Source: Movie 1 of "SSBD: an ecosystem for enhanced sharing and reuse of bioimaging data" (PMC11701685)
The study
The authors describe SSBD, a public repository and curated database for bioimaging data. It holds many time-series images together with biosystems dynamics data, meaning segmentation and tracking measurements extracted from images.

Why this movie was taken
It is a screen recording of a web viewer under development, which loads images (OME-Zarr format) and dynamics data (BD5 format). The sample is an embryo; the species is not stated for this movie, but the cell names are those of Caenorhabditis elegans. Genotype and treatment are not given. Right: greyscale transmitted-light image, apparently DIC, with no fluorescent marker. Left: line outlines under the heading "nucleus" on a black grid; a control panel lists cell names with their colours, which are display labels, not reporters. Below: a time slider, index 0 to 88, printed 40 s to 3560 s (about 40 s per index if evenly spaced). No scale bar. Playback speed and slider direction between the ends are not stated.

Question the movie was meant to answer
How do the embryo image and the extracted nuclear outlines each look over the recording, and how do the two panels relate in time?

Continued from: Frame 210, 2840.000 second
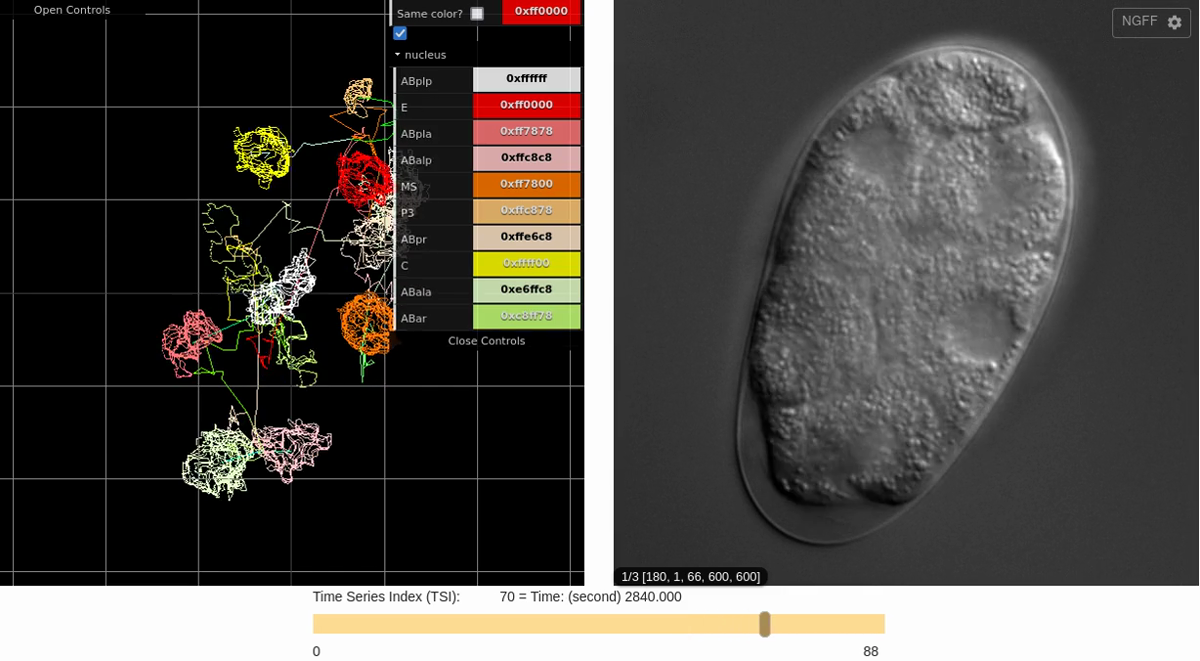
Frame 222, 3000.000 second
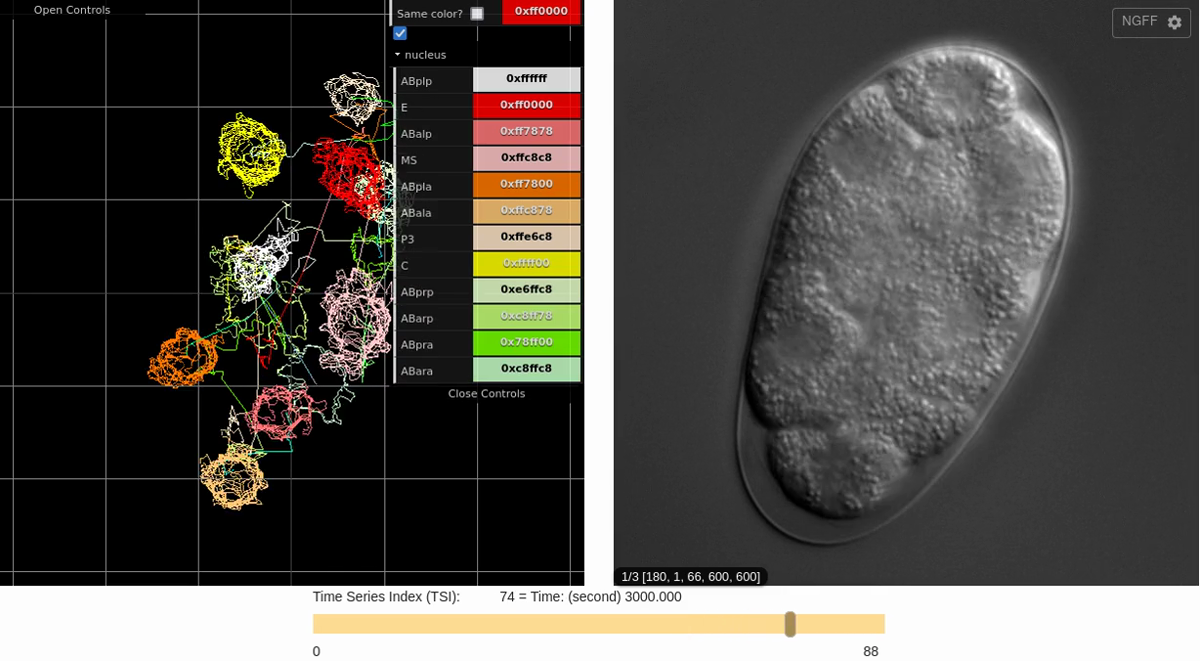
ABpr and ABar complete nuclear division, taking the embryo to twelve named cells: eight AB descendants plus MS, E, C and P3. ABpr is listed as ABpra and ABprp by 2920 s, but ABar becomes ABara and ABarp only by 3000 s. ABar's contours were already widely separated at 2840 s, which supports the anaphase reading; the annotation probably splits it late, so the labels may exaggerate its delay. ABara ends anterior–ventral and ABarp posterior–dorsal.

ABala, ABalp and ABpla now rebuild their nuclei, as their ragged outlines become rounder. ABala rounds into a distinct cap at the anterior tip with notches on both flanks, while ABalp's nucleus shifts posteriorly, completing their separation.

MS appears to be approaching mitosis: its outline enlarges along the anterior–posterior axis with end projections, perhaps centrosomal, and its smooth area becomes less distinct. E's outline also elongates. P3 keeps a visible nucleus behind a curved boundary at the posterior tip, as expected for the slower-cycling germline cell.

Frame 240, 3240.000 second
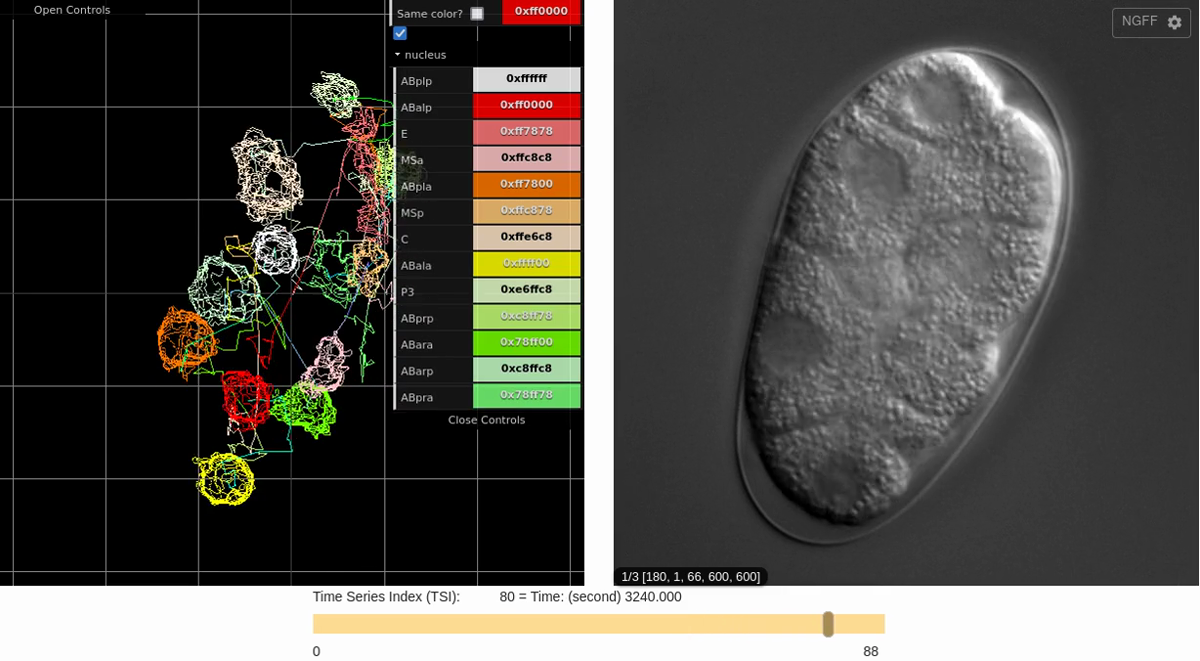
MS divides along the anterior–posterior axis and E follows, while the eight AB descendants are mostly rebuilding their nuclei. MS's outline is stretched at 3080 s and dumbbell-like by 3160 s, consistent with anaphase. By 3240 s it is split into MSa toward the head and MSp behind it, giving thirteen named cells. A small ventral notch level with the gap between them may be the cleavage furrow. E's outline lengthens at 3160 s and is long and narrow at 3240 s, so E is probably in anaphase but not yet relabelled. This sequence supports the earlier reading of MS's approach to mitosis.

ABplp, ABara and ABarp exchange ragged outlines for rounder ones, consistent with re-forming nuclei, and ABara settles ventrally beside ABalp. C's outline becomes larger and angular, perhaps as centrosomes separate before mitosis, although a smooth nuclear area remains. P3 stays compact with a visible nucleus, and the cleft beside it deepens, probably as neighbours change shape. In *C. elegans*, lineage-specific cell-cycle control keeps the germline slowest.

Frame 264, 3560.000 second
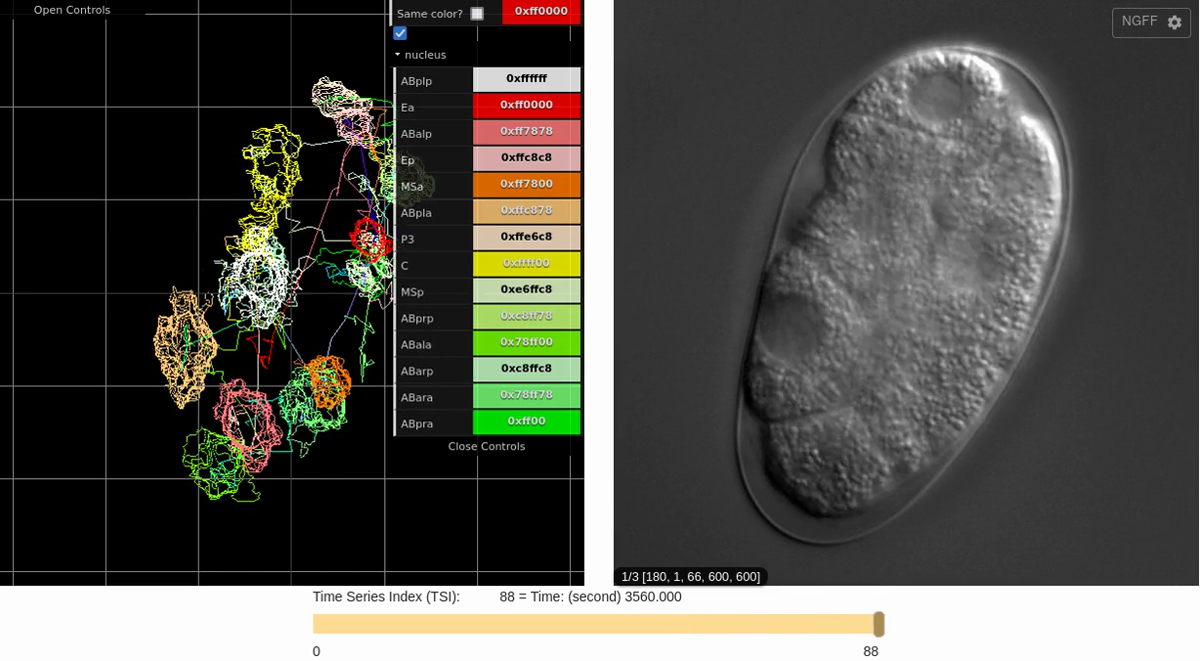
E completes nuclear division along the anterior–posterior axis, bringing the embryo to fourteen named cells. Its outline is split by 3320 s into Ea, nearer MSp, and Ep, beside P3, which supports the earlier anaphase reading. In *C. elegans*, these two gut precursors later lead gastrulation. MSa and MSp become compact as their nuclei re-form, and the ventral notch smooths out by 3400 s, probably as the daughters press together.

C divides next: by 3480 s its outline is a long axial column, about a third longer than at 3400 s, and its broad smooth nuclear area has faded, consistent with anaphase. At 3560 s a deep dorsal indentation lies level with the waist of this outline, so it is probably C's furrow, although its front wall meets ABpla and reshaping of that boundary may contribute. C is still listed as one cell.

The AB descendants are probably approaching their next mitosis. ABpla's outline lengthens around a still-visible nucleus, ABalp and ABplp enlarge, and ABala's nucleus is no longer distinct, through envelope breakdown or leaving focus. P3 keeps a sharp nucleus, so the germline cell still lags as the recording ends.

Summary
A *C. elegans*-like zygote turns one large cell into named lineages by unequal, oriented and staggered divisions inside a fixed eggshell. P0's nuclear border blurs by 120 s, its nuclear region is gone by 200 s, and it forms a larger AB and smaller P1 by 440 s. AB divides first, tilted by confinement, followed by P1. ABa, ABp, EMS and P2 form a diamond by 1320 s.

ABa and ABp enter mitosis nearly together, around 1800–1880 s. EMS gives MS and E by 2200 s, and P2 gives C and P3 by 2440 s. The four AB granddaughters are split in the annotation between 2840 and 3000 s, MS by 3240 s and E by 3320 s. At 3560 s fourteen cells are named, C is probably starting to cleave, and P3 still has a sharp nucleus.

In *C. elegans*, PAR polarity sets size and timing differences, while contact signals such as Wnt and Notch assign fates; these molecules are not visible here.

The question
The movie answers this clearly for the overall match, but only partly for precise timing. The embryo changes from one granular cell to a packed cluster, while the outlines change from one lobed object to fourteen. Both follow the same sequence, and outlines generally overlie smooth nuclear or spindle regions: P0 at 40 s, AB's dumbbell at 1160 s, MS and C at 2840 s, and P3 at 3560 s.

Relabelling is not the same as cytokinesis: at 1240 s P1 is already split in the outlines before a boundary is clear. The contours appear to combine depths while DIC shows one plane, the display advances in 80 s steps, and the control panel hides some cells, so not every outline can be checked.

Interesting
First, ABp, with ABa, rounds before mitosis and squeezes EMS into a crescent (1640–1800 s), and EMS re-expands by 2040 s. Rising cortical tension could temporarily reshape signalling contacts. The shape change is clear, the cause only probable, though AB bulges into P1 before its own mitosis in the same way, and tension explains that bulge in other embryos [PMC3254656]. NMY-2 imaging, cortical laser cuts or acute myosin inactivation would test it.

Second, the "nucleus" outlines become dumbbells during division and gain side lobes before it. They probably include granule-free spindle and centrosomal cytoplasm, so could report spindle orientation without labels. I am fairly confident: an earlier DIC method found *C. elegans* nuclei by their smooth texture and followed them through division [PMC1175842], although the method used here is not stated. Co-imaging histone, tubulin and a nuclear-envelope marker would show which structures they trace.

Third, P1's nuclear region breaks down about 80–240 s after AB's, P2 divides last of its generation, and P3 has not divided by the end. The germline lag therefore recurs. The order is well supported, but one embryo gives no variability. Timing envelope breakdown in many embryos, with *chk-1* or *par* perturbation, would separate checkpoint delay from polarity-dependent regulator inheritance.

